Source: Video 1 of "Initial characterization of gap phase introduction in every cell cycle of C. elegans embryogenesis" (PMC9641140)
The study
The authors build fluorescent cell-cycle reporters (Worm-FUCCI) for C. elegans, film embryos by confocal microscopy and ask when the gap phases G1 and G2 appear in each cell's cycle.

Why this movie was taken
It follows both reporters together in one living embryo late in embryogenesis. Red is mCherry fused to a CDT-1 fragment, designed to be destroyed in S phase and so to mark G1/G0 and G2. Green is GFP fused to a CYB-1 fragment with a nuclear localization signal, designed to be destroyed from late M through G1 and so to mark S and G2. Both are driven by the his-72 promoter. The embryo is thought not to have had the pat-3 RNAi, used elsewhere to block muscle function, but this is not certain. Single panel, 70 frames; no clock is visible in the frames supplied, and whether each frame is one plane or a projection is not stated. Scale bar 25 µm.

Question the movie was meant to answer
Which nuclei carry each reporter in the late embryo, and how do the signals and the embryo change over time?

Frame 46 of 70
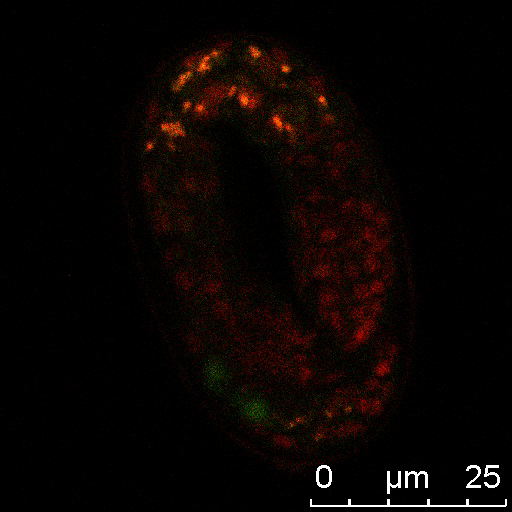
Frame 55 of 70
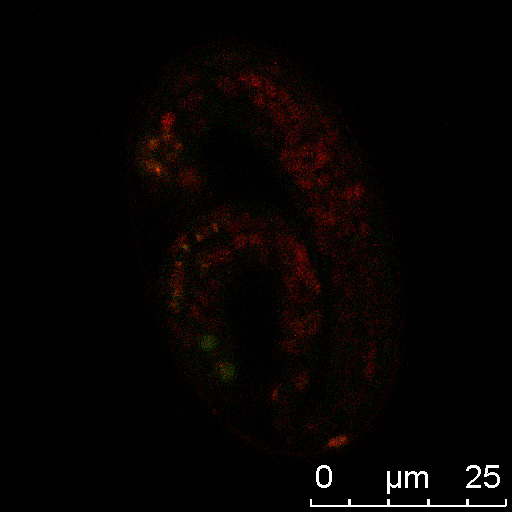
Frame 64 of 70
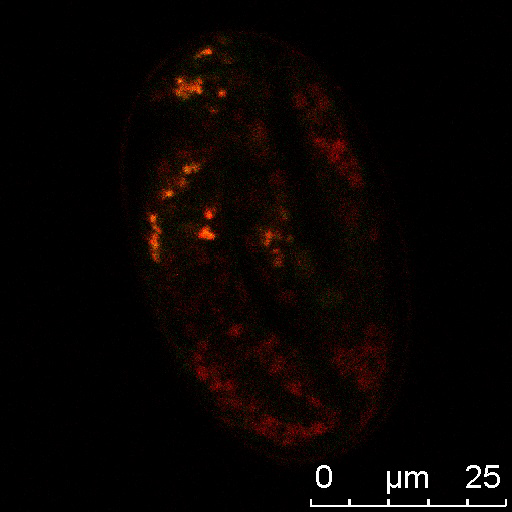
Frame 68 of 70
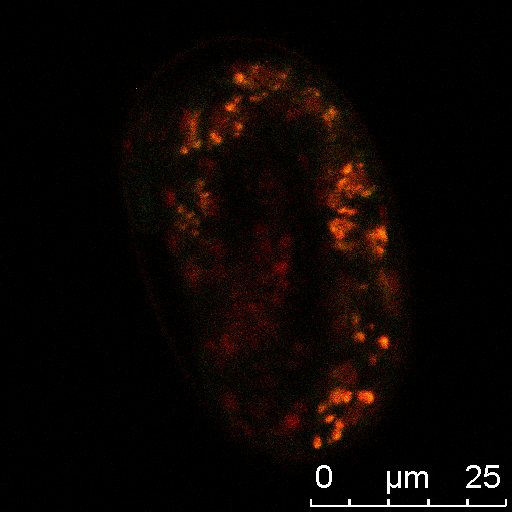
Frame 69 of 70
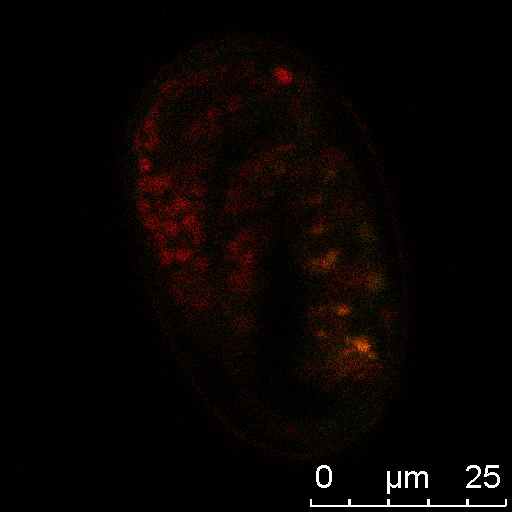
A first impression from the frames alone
Reporter balance in the pair shifts from CYB-1 alone to a weak double signal without a visible division. Seen: both nuclei are clearly CYB-1-dominated in 52, look mixed by 54-55 and are faint and mixed through 58-64, although other CDT-1 nuclei do not rise in parallel. Established: both reporters together are the designed G2 pattern. Inference: CDT-1 may reaccumulate late, its transgene may switch on late in germ cells, or GFP loss may reveal a constant weak red background. Depth can also attenuate the two channels differently.

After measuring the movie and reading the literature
Late green pair turns red after mother divides
In one embryo, two small neighbouring nuclei gain red marker and then lose green marker late in the movie, most simply because they are newborn sisters of a late division (probably V5 and Q) entering G1, not germ cells entering G2.

This is one pair in one embryo. There is no DNA marker, lineage trace, frame clock or reporter-free control, so the division, the cells' names and red being CDT-1 are inferred.

The colour change is real but starts earlier than described. Red/green excess is flat at 0.256 (0.23-0.28) through frame 34 and 0.29 in 44-47, then 0.62 in 52-56 and 0.85 in 57-62. All 20 nuclei measured in 52-62 exceed 0.32, against 5 of 35 before frame 35; 16 of 20 exceed 0.46, against none. Red excess itself rises from 2-7 to 12-17 while control spots stay near zero and other CDT-1 nuclei are flat. Against the first reader, frame 52 already contains red, and within 52-62 red does not rise further (rho -0.44, p=0.20); there the ratio's increase is not significant (p=0.19) and reflects fading green.

What comes before matters most. A second green nucleus lies nearby in 2 of 34 early frames, but in 17 of 17 frames from 44 to 60. All 30 late nuclei are smaller than the early median, 280 against 461 pixels. In between, green is diffuse and cell-shaped, then two-lobed. That looks like mitosis followed by re-import of the reporter. Green per nucleus falls to 26%, more than halving, so some degradation or dimming also occurs.

The simplest reading is that two sisters enter G1: leftover CYB-1 fades as CDT-1 builds up. The paper's design figure predicts this and its Earpa trace shows it. The likely mother is V5Q, reported as the last CYB-1 cell, dividing about an hour before hatching into V5 and Q. Germ cells are less likely: the authors report that Z2 and Z3 lose CYB-1 and gain no CDT-1. The two-nucleus view in frame 12 is the best evidence for that rival; left and right V5Q would also explain it.

Video2 cannot test this. Its two V5Q nuclei stay at 0.20-0.21, but so do all green pixels, and it misses the paper's own G2 rise.

The source paper is the nearest known work. It plots V5QL only to G2 in paralysed embryos, and I found no plot of its daughters. What is left is one more example of a known switch. A chromosome marker, z-stacks and a strain without CDT-1 reporter would settle it.

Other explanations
1) Germ cells Z2/Z3, late transgene onset or G2: about 10%. For: adjacent nuclei by the gut; frame 12 shows two green nuclei 43 px apart, similar to the late spacing of 36-58 px, and frame 5 has a weaker second green object near the gut. Against: only 2 of 34 early frames show a second nucleus, against 17 of 17 later; smaller nuclei after a diffuse phase; the paper reports no CDT-1 in Z2/Z3 and CYB-1 lost after the 350-cell stage. 2) Fading green revealing a constant red background: about 7% as the whole cause, but a real contributor within 52-62, where only green falls. Against as whole cause: red excess rises from 2-7 (36-47) to 12-17. 3) Bleed-through or colour mixing: may explain most red in 1-47; fails for 20 of 20 nuclei in 52-62 at slope 0.32. 4) Depth attenuation: can scatter frames; untested without stacks. 5) Gut autofluorescence: red plus green, growing late; contaminates some points, but the median stack is a nucleus-shaped spot. 6) G2 in an undivided pair: under 5%.

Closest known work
PMC9641140 (source, opened) is nearest: same reporters, same CYB-1 to CDT-1 hand-over after a last division (Figs 1D, 3C), same presumed mother (Fig 4). Left as new: only one unplotted example, in the presumed V5/Q daughters. PMC7880687 (opened, passages): CDK sensor read at mitotic exit in embryonic gut and larval lineages; different sensor, V5/Q not described in the passages read. PMC1482691 (opened, keyword search): nothing on V5/Q found. PMC5291519 and PMC8294487: search abstracts only (CDK/mcm-4 sensor; L1 germ-cell quiescence).

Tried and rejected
First blob finder caught scale-bar text and granules; redone with masking and some hand-chosen frames, so measurement was not blind. Bleed-through, constant background, nearby control spots and parallel brightening of other nuclei do not explain 20 of 20 late nuclei. A continued red rise inside 52-62 was tested and not found. Video2 as a control failed: it does not show the paper's own G2 rise. Early absence of a pair was tested: 2 of 34 frames have a second nucleus, so my earlier 'normally one' is now counted.

